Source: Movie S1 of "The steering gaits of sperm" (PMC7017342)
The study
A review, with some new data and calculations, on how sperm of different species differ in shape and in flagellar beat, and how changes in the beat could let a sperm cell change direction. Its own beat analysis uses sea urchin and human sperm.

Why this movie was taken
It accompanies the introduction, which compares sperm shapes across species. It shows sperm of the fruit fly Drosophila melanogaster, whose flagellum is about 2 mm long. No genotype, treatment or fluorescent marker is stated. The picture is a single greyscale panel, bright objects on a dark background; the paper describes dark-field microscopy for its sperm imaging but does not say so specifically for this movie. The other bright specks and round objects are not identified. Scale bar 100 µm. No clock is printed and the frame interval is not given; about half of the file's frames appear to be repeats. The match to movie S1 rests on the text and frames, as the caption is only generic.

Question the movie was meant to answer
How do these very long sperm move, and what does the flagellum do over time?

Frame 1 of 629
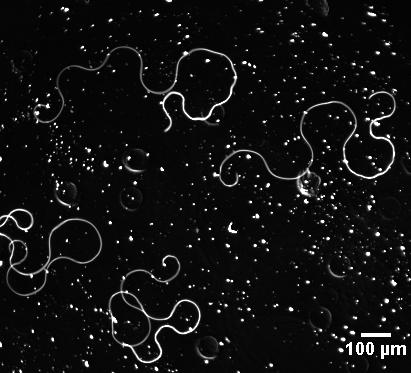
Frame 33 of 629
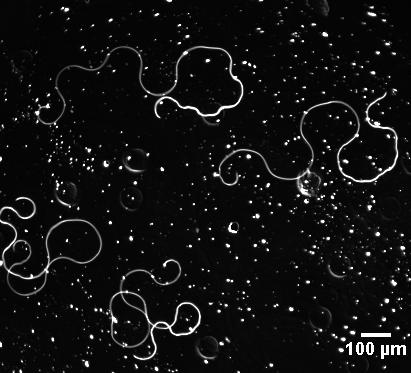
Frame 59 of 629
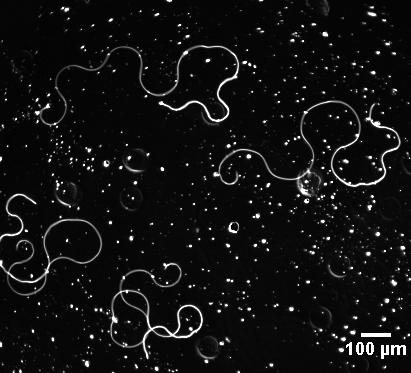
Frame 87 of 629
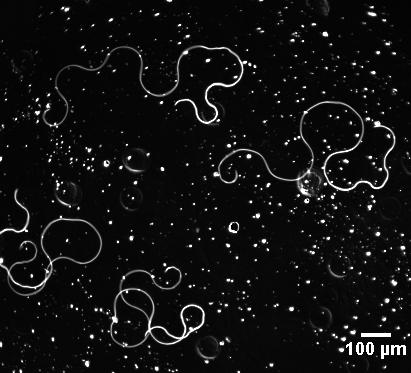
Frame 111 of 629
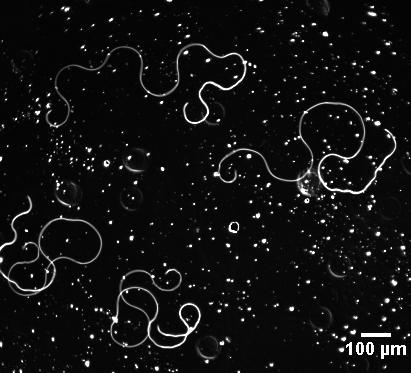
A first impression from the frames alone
A bend runs off the dim end, opposite in direction to and about ten times slower than the bright-end waves. The dim hook shortens, its inflection moves toward the dim end, and the opposite bend takes over by frame 521. If active, one axoneme carries waves outward in both directions from a middle region, at two very different speeds. The dim crest also drifts about 20 µm toward the bright side, the direction in which dim-end waves would push. The two ends might therefore thrust against each other, which would also fold the middle. Elastic unwinding or forcing by the bright half remains possible.

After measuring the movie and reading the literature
One fly sperm tail bends outward both ways
In one of four fruit fly sperm in the movie, bends travel outward from a nearly still point inside the tail, fast towards the bright end and about eight to ten times slower towards the dim end, where the last hook snaps over to the opposite side.

What cannot be tested comes first. There is no cut tail, ATP control, labelled head or clock here, so whether the dim end is active is inferred. The full event was measured in one of four sperm, once.

A fruit fly sperm tail is about 2 mm long, so different stretches can behave differently. The first reader saw, in the uppermost sperm, a bend run slowly off the dim end while fast waves ran off the bright end. I traced this tail and mapped its curvature.

The observation holds in that sperm. The boundary between dim hook and opposite bend moves from 68 px to 10 px from the tip over frames 1-481, at 0.12 px (0.4 µm) per file frame. Bright waves move the other way at about 1 px per frame where well measured; some later lags are ambiguous. The ratio is eight to ten. A nearly still junction lies about 0.47 mm from the dim tip, and junctions either side creep away from it.

Sliding through a fixed path can explain at most about 6 of the 58 px. The hook tightens to twice its curvature until frame 421, loosens over the next ~50 frames, then its last 20 px flip to the other side in about 20 frames. In 8 of 8 runs of a passive elastic model driven by the measured inner motion, the tip changed first; in the movie it changes last. The model is simple, without a positive control, twist or adhesion. Active bending is the best explanation for this cell (about 70%). Rolling of a curved tail, or adhesion and release, remains open, especially for the flip.

Repetition speaks against a general rule. Sperm 2 keeps its hook throughout, with only a far slower tipward junction. Sperm 3 and 4 seem to lose their hooks by eye, but could not be traced.

Opposing thrust is not established. The dim crest moves about 25 µm brightward, yet material near 160 px hardly moves: the dim part folds, for which thrust is one of several possible causes.

The source paper calls the motility 'complex', shows one still and analyses other species. The nearest paper I opened shows tail-first swimming (PMC3098850). An unopened paper I recall reports waves in both directions. What may be new is both directions at once in one tail, so I score a new case of a known kind.

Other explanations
1. Passive unwinding: about 6%. Predicts fading from the free end; the opposite is seen up to frame 421.
2. Forcing by the bright half as the whole cause: about 8%. The model carried the measured inner motion and failed; boundary motion is smooth (scatter 1.25 px).
3. Sliding through fixed bends: about 3%. At most about 6 px of possible sliding against 58 px.
4. Slow rolling or twist of a curved tail seen in projection, or adhesion and release: about 12%. Could explain the flip; a speck lies next to the hook. Projected length is not visibly shortened at frames 457-493, but that trace favours the expected length, so this is weak evidence. Not excluded.
5. Tracing, drift or display artefact: about 1%. Visible by eye; no splices in decoded frames. Repeated frames alter time units, not direction or ratio.

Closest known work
Nearest opened: PMC3098850 (Köttgen 2011, passages): Drosophila sperm move tail-first in the female tract (all but 2 of 222) and hyperactivate. Same: either end can lead. Differs: the passages read do not describe opposed bends at once in one tail.
PMC9915733 (WDY preprint, passages): fastest control tails beat at 12-13 Hz, and beating need not give propulsion; no slow dim-end bend in the passages read.
PMC7802972 (opened by keyword): only a reference list hit.
Not opened: Yang and Lu 2011 (Biology of Reproduction), recalled from memory as reporting arc-line waves and both base-to-tip and tip-to-base waves in Drosophila sperm; the search did not return it. It may already contain this.
Left as new relative to what I opened: both directions at once in one tail, at very different speeds, around a still point.

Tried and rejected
A first multi-setting tracing run returned nothing. Tracing of sperm 3 and 4 failed at crossings and is not used as numbers. Two of three bright-wave lags in frames 237-369 were negative, which read literally means the opposite direction; I take this as period aliasing because the kymograph bands run to the bright tip, but it is not independently tested. Values at 397-471 disagree. Sliding and passive relaxation to a straight or final shape were tested and rejected as whole explanations. Sperm brightness rises from about 60 at the dim end to about 150 at the bright end, which does not identify the head. A planned check of foreshortening frame by frame through the flip was not obtained because that script stopped early.

